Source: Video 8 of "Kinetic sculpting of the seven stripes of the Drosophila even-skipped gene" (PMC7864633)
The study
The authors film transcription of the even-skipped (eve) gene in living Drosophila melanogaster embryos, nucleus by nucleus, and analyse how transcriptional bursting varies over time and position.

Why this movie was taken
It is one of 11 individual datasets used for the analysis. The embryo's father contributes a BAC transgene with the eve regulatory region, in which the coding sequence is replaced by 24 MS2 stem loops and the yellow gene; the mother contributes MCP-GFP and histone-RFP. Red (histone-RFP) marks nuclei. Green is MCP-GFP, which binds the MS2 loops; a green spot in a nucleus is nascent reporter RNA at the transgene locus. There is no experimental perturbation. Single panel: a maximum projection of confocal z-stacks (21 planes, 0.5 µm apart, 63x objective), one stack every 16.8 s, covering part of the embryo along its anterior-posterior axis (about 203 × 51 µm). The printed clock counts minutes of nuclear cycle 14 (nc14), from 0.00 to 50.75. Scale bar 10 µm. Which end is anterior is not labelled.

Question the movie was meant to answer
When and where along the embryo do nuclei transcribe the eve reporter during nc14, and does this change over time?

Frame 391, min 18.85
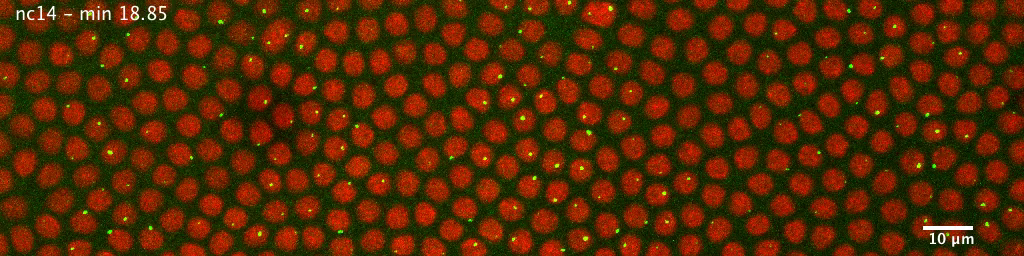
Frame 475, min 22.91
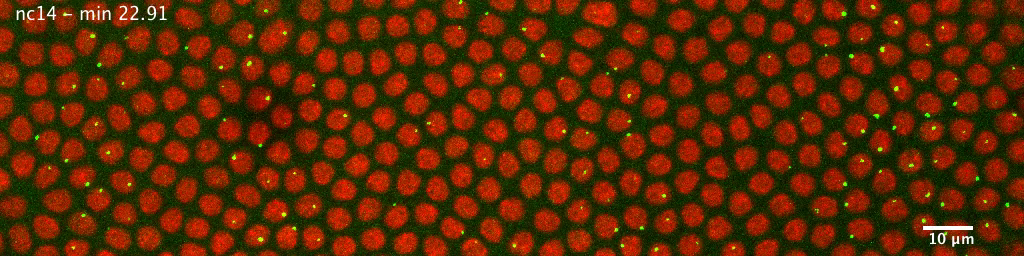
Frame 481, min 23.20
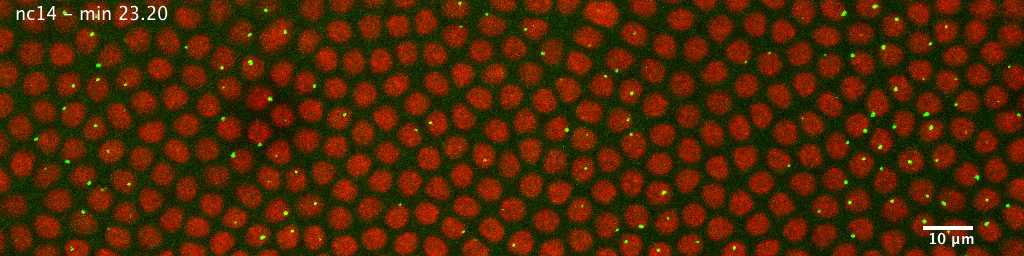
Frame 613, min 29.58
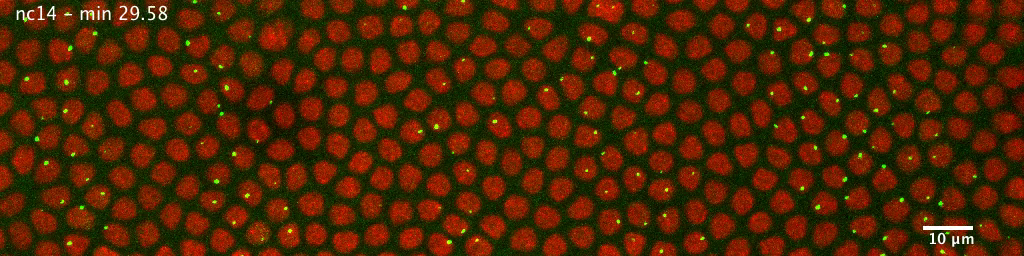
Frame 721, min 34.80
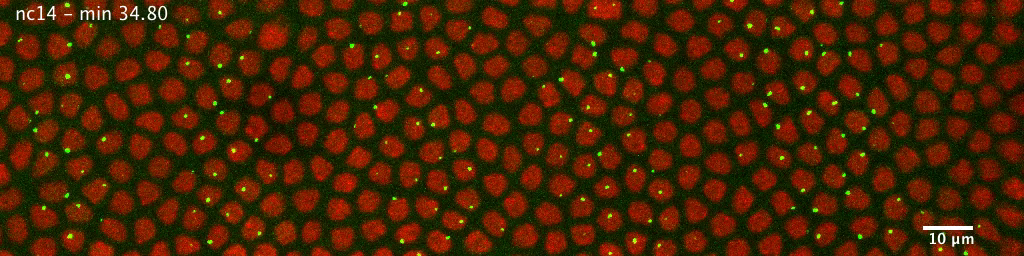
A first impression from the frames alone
The same nuclei go from highly active to almost silent and back to highly active. Seen and previously counted: one group is 83% active at 15.9 min, 4% at 26.4 and 83% at 50.8. The early peak of activity therefore does not simply sharpen into a band; it becomes a gap and is later recruited again. Inference: the first phase may use early broad activation, the silent phase gap repression, and the return a shifted band or the late autoregulatory element. Nuclei that experience both active phases allow a test of transcriptional memory: whether early activity changes the speed or burst properties of reactivation.

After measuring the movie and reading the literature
Same fly nuclei fire, fall silent, fire again
In one fly embryo, 21 of 100 tracked nuclei in the zone where eve stripes 5 and 6 form transcribed the eve reporter early, were almost silent around 26 minutes, and were highly active again by the end, as the stripes filled in from behind.

No repressor, enhancer deletion or mutant is available in these movies, so the cause of the silence and of the return is untested. What can be tested is whether the same nuclei are used twice, and they are.

I tracked 259 nuclei and assigned transcription spots to them. In the zone between the early bands, 21 of 100 nuclei were active early, nearly silent at 23-28.5 min and active again after 44 min; 12 fell silent for good, 11 never fell silent, and 27 other early-active nuclei were intermediate. In the clearest strip, activity went from 96% to 0% to 76%, but other strips at x 400-440 simply declined. A montage of 8 of the 21 shows the same nucleus lit, dark and lit. Silent nuclei sit close to the green background, histone signal is unchanged, and neighbouring stripes are bright in the same frames.

The number is what independent early, middle and late activity would give within the zone (21 against 20.7). Position and time therefore account for it; there is no special set of nuclei.

The zone is where stripes 5 and 6 later lie. More posterior nuclei restart first (rho about -0.7), although one of six stripe fits across three embryos is nearly flat and switch-off time shows no clear order. I read this as an early broad domain, a gap as it resolves, and stripes forming in or moving over that gap. Gap repression is inferred. Two other posterior embryos repeat it (10 of 215 and 25 of 249 strict). Two anterior ones show few strict cases (3 of 185, 3 of 209) but do contain long gaps (33 and 21).

The paper already describes stripe 5 arising in the quiet area left by stripes 4 and 6, plots it, shows activation at anterior stripe edges, and displays it cell by cell in Video 19. I found no count of nuclei used twice, but Figures 1, 2, 4, 8 and Video 24 were not opened.

Memory was not detected in 181 restarts from three embryos: onset -1.0 min (95% CI -4.1 to 2.1) per unit of early activity. Only 22 lacked early activity, so this is weak. It agrees with optogenetic work in which Knirps repression reverses in about 2.5 min without memory.

Verdict: a true observation, already visible in the source; the count and a weak null are the only additions.

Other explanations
1. Different nuclei occupy the two phases: tested by tracking (259 tracks) and montage (8 of 8 nuclei); rejected for those shown. About 2%.
2. Spots lost to focus, bleaching or depth: tested by green level, histone level and neighbouring bands in the same frames. Spots return later although green background falls from 51 to 27. About 1%. No z-stack was available.
3. Long gaps between ordinary bursts: most gaps are long (median 12.6 min) and restarts are ordered in space, against it. The shuffle test (21 vs 20.7) does not help decide. A few individual gaps may be this. About 5%.
4. Late autoregulatory element drives the return: not testable here; needs enhancer deletion. Restart around 29-33 min in spatial order fits a moving stripe more simply. About 20% as main driver.
5. Memory of early activity: tested, not detected. 181 restarts (nuclei) in three embryos, position-corrected: onset -1.0 min (95% CI -4.1 to 2.1), fraction on in next 8 min -0.06 (-0.14 to 0.015), brightness 0.1 noise SD (-4.0 to 4.2) per full unit of early activity. Only 22 of 181 had <15% early activity, and single-zone onset estimates range from -13.1 to +7.1 min, so a modest effect either way is not excluded.

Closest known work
Nearest: PMC7864633 (source; opened in part): same embryos, population gap, stripes moving over nuclei, Video 19. Left as new: the count of nuclei used twice.

PMC11513125 (opened by search words): eve 4+6 reporter; Knirps gives long-lived silence in single nuclei; optogenetic export reactivates 97%, mean 2.5 min, independent of time silent. Same: on, off, on in single nuclei, and no memory found. Differs: forced reactivation, one enhancer, memory of silent time rather than of early activity. Left as new: only the unperturbed case.

PMC10948998 (opened by search words): Kruppel dose shifts stripe 5; in passages returned, no match for reactivation or memory.
PMC5633203 (opened by search words): eve stripes shift anteriorly; fixed tissue and model in passages returned.
PMC6281682 (abstract only): Zelda and memory through mitosis, not within a cycle.
Lim et al. 2018, PMC6099890: could not be opened.

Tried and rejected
Different nuclei, focus loss and bleaching: rejected. A special on-off-on class: not supported (21 vs 20.7 expected). Memory: not detected. In the main movie alone, output after restart leaned lower with early activity in stripe 6 (rho -0.54, p 0.07, n=12) and stripe 5 (rho -0.26, p 0.14, n=34); pooled, the effect on fraction on is -0.06 with a CI just crossing zero and on brightness none. The -13.1 min onset estimate in stripe 6 of the main movie has only one nucleus with <15% early activity. Absence in anterior movies: not upheld under the looser rule (33 of 185, 21 of 209).

